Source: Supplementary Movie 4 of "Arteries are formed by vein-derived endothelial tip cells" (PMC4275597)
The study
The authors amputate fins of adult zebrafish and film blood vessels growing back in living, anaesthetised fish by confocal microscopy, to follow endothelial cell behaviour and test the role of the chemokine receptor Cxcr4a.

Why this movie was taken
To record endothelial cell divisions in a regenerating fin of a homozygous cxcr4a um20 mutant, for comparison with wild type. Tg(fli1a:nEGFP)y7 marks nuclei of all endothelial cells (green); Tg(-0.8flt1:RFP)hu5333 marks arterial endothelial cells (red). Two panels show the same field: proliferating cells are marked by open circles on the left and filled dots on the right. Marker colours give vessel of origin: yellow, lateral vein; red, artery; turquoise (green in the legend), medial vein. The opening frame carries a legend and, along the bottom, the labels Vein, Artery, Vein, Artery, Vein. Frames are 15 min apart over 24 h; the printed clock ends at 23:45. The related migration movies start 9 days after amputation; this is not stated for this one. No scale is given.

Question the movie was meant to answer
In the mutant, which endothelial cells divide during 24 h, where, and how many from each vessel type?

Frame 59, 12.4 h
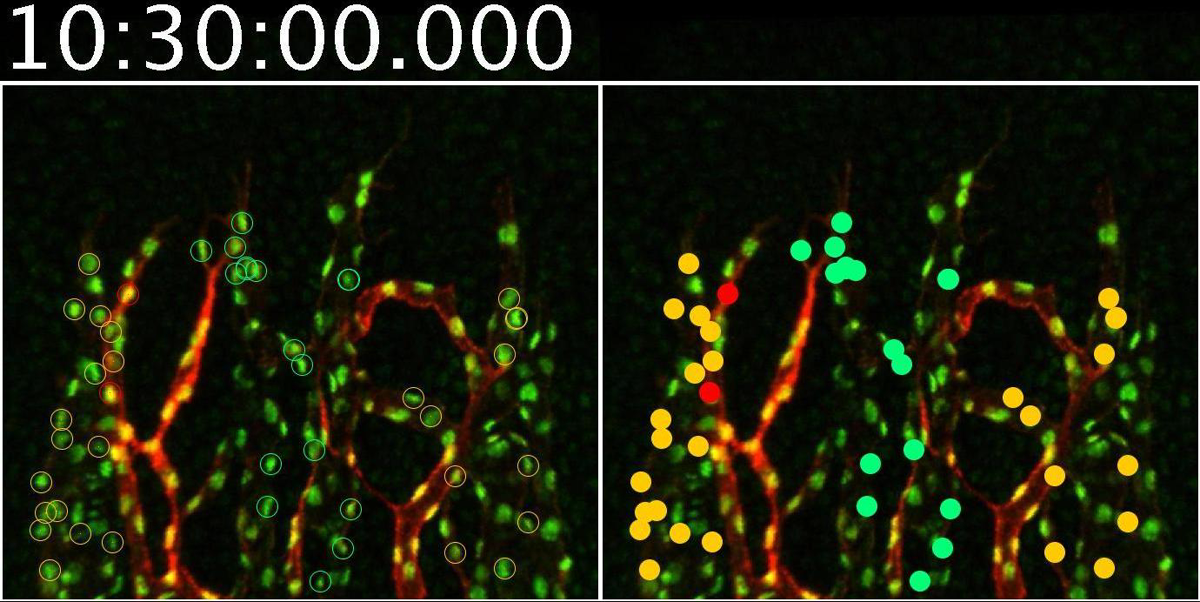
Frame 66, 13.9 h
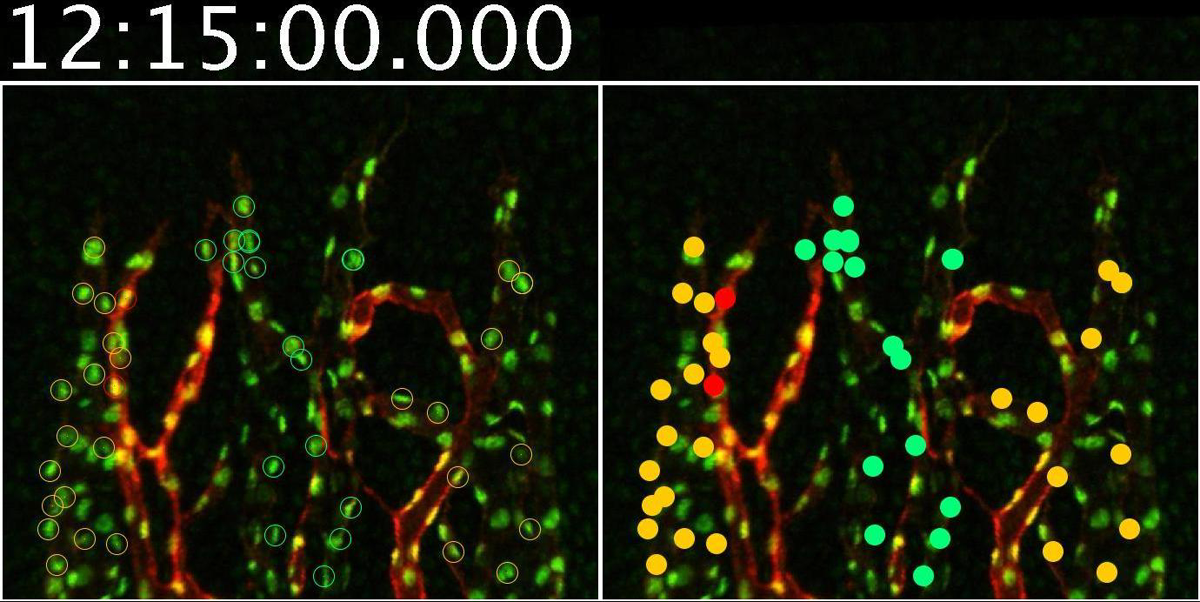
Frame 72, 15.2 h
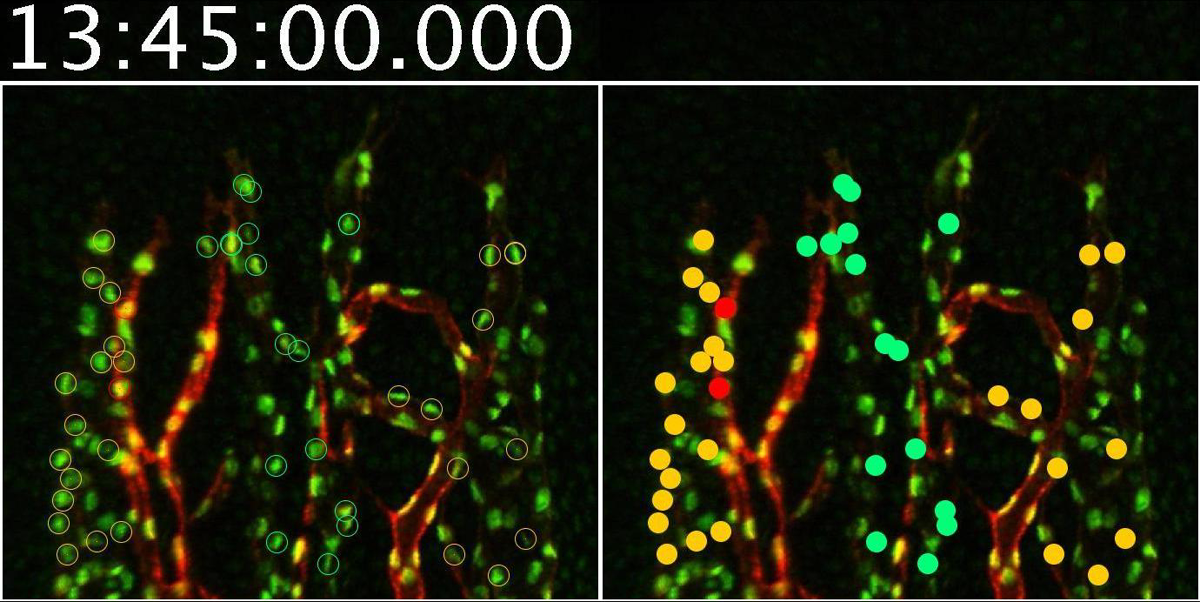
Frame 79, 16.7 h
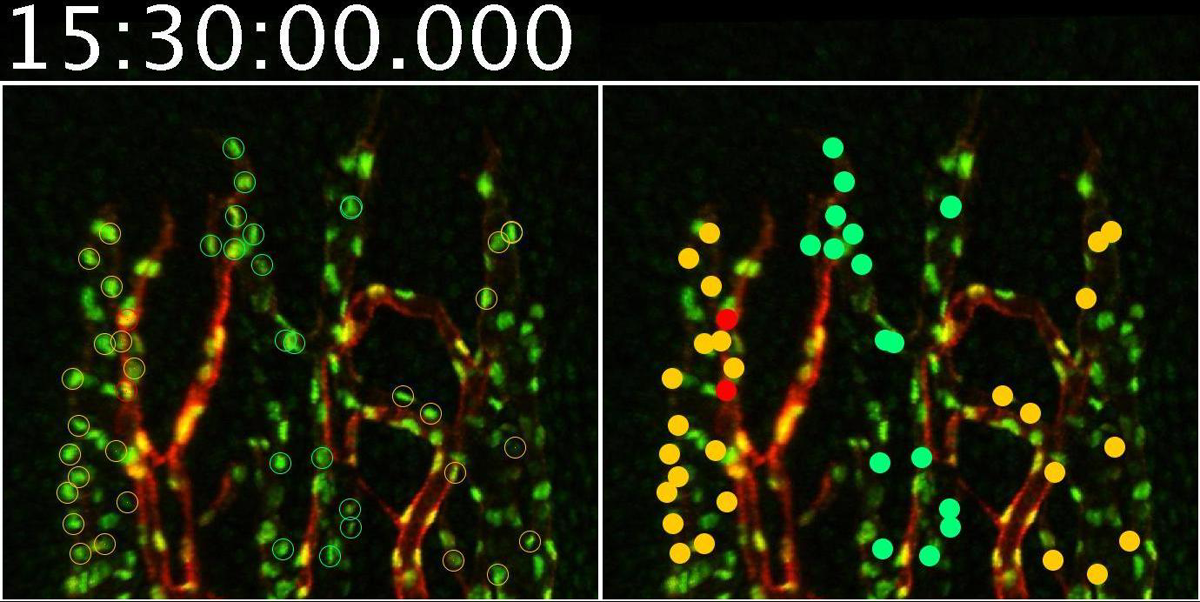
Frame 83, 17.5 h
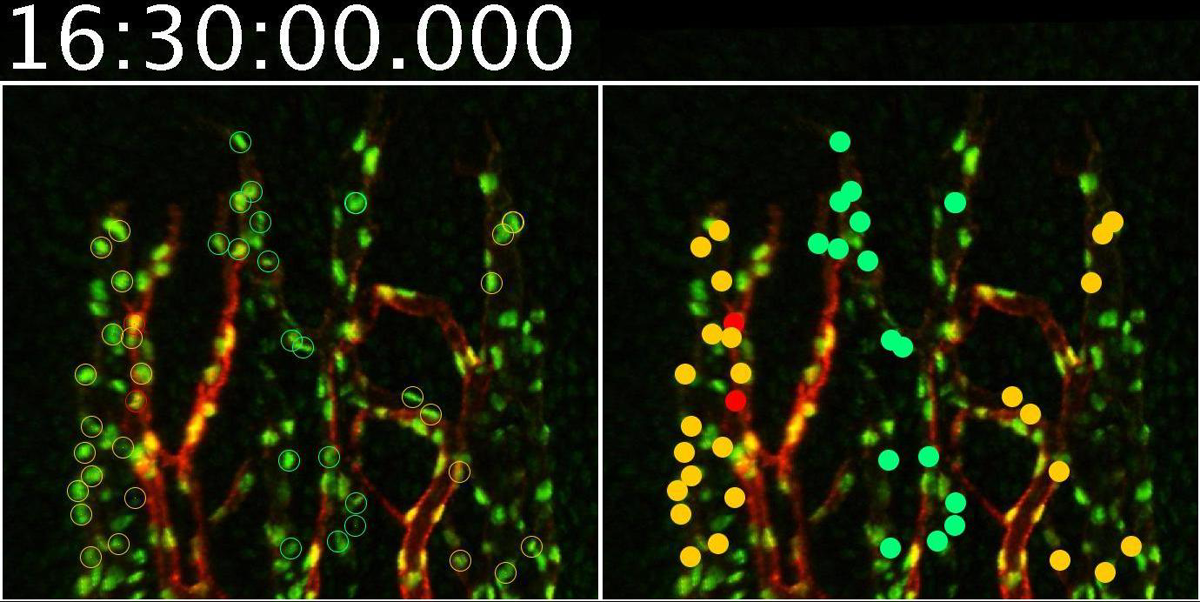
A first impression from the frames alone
Resident arterial nuclei leave the end of the artery as a vein-derived cell reaches its tip. Until about 9:15 a bright, unmarked RFP-positive nucleus sits at the crest, with others strung down the limb. Between 9:15 and 11:00 the uppermost nucleus is displaced well toward the fin base, and the distal RFP tube becomes thin and has no bright nucleus of its own. Over the following hours the remaining nuclei gather nearer the bridge. In the same window a marked medial-vein-derived cell moves onto the arterial tip (from 9:45). The notes follow the marked cells and do not mention this. Inference: arterial cells may move proximally while vein-derived cells take over the tip, so the artery's end changes occupants without arterial division. If so, retrograde arterial movement persists without Cxcr4a. A nucleus sliding within a stretched cell, or loss of focus, would look similar.

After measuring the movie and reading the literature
Artery-end nucleus slides back; vein-derived nucleus arrives later
In one regenerating fin lacking Cxcr4a, the outermost of six nuclei at the end of one artery slid about 15 micrometres back toward the body in about an hour, and a vein-derived nucleus moved into the thinning stretch it left only about ten hours later.

This is one event in one artery of one mutant fish, and the tests that would give its cause (junction or membrane label, z-stacks, flow) cannot be run on these movies.

The first reader saw resident nuclei leave the end of the left artery in a cxcr4a mutant fin as a vein-derived cell arrived. The core is real, for one nucleus of six. It can be followed frame by frame. For almost ten hours it stayed 72-77 um from the artery's bridge; between 9:45 and 11:00 it slid to about 60 um and came to rest against the next nucleus. The other five hardly moved. That rules out drift for this step, and continuous tracking makes a focus swap unlikely. The stretch it left narrowed from about 15 to 8 pixels and dimmed, with a partial recovery at 15 h, while mid limb stayed bright and widened.

Two parts need correcting. The slow gathering toward the bridge is mostly the bridge moving down the frame by about 33 um; only the lowest nuclei end closer, and the displaced nucleus later lies about 70 um from the bridge again. And the exchange of occupants is not simultaneous. A medial-vein daughter came beside the tip at 10:00-10:45, but the emptied stretch stayed nucleus-poor until about 21 h. Then one of seven vein-derived nuclei nearby moved 17-20 um down into it. Around that time a dark gap opened in the limb's red signal, and the displaced nucleus faded; the right artery and field green were stable, though the left trunk's red declined.

I lean toward partial regression: withdrawal of the end cell, then late vein-derived occupation. Another arterial branch in this field thins to a thread, and such retraction is known in retina and embryo. Against it, the gap is faintly bridged again and the sleeve ends up holding a nucleus. A nucleus sliding inside a stationary cell is not excluded, and failing perfusion late in the session could contribute.

The source paper plots the movement without discussing it: Movie 5 follows the same fish, its pink artery dots make the same step, and Fig 5c prints those tracks. The text read speaks only of tip cells failing to turn. In the one wild-type fish, artery dots also move out and back, more slowly and without correction for tissue movement. Displacement of arterial by venous cells is known in embryonic vessels.

What is left as new is the description of a single event. It does not show that arterial retreat or backward vein entry is independent of Cxcr4a.

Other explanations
1. Nuclear sliding in a stretched cell whose body and junctions stay put. About 0.27. For: a red sleeve reaches the crest for hours. Against: it narrows by almost half, which a pure slide does not require. Not excludable.
2. Active retrograde arterial migration with vein-derived takeover, without Cxcr4a (first reader). About 0.2. For: direction; a vein-derived nucleus finally enters; wild-type arterial dots also return. Against: 5 of 6 nuclei do not join, replacement lags about 10 h, 6 of 7 nearby blue dots do not enter, and the pieces nearly separate.
3. Drift or registration. Explains most of the slow in-frame shift (bridge about 33 um) but not the step, in which one nucleus closes on its neighbours. About 0.03 for the step.
4. Focus change or spliced frames. Continuous tracking; no duplicate or jump frames (differences 5.9-10.1). About 0.02 for the step; z-stacks would settle it. Remaining 0.03: other.
The late gap and fading may partly reflect failing perfusion or tissue health late in a 24 h session; left trunk red also declines.

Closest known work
Nearest: PMC4275597 (opened). Same fish and same plotted arterial tracks; reports backward migration of vein-derived tip cells into wild-type arteries and its loss in mutants. Left as new: only the description of this one event (single-nucleus slide, thinning, delayed entry of one vein-derived nucleus).
PMC6294260 (opened, passages): embryonic intersegmental vessels that become veins have arterial cells displaced by venous cells migrating upstream. Same occupant exchange; different vessel, stage and outcome, and no net migration in arterial vessels.
PMC4401640 (opened, passages): regression by endothelial retraction after stenosis, in mouse retina and zebrafish embryo. Same kind of event; different tissue and genotype.
PMC8918813 (opened, passages): oriented endothelial migration in embryo trunk; nothing on fin in the passages read.
PMC4401649 and PMC8318303 (not opened, search openings only): pruning by cell rearrangement.

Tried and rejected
Background registration: cumulative shift 118 px above the vessels against 7-18 px inside the loop, so no single drift correction is valid; the bridge was used instead. Automatic tracks of the second and third nuclei merged and pink-dot links merged, so I used raw peaks and raw dot positions. My first version gave the vein-derived nucleus about 25 um; that used a merged dot, and 17-20 um is the supported figure. Four searches on later or Cxcr4-independent fin-artery work found no direct report, within open PMC titles and abstracts only.

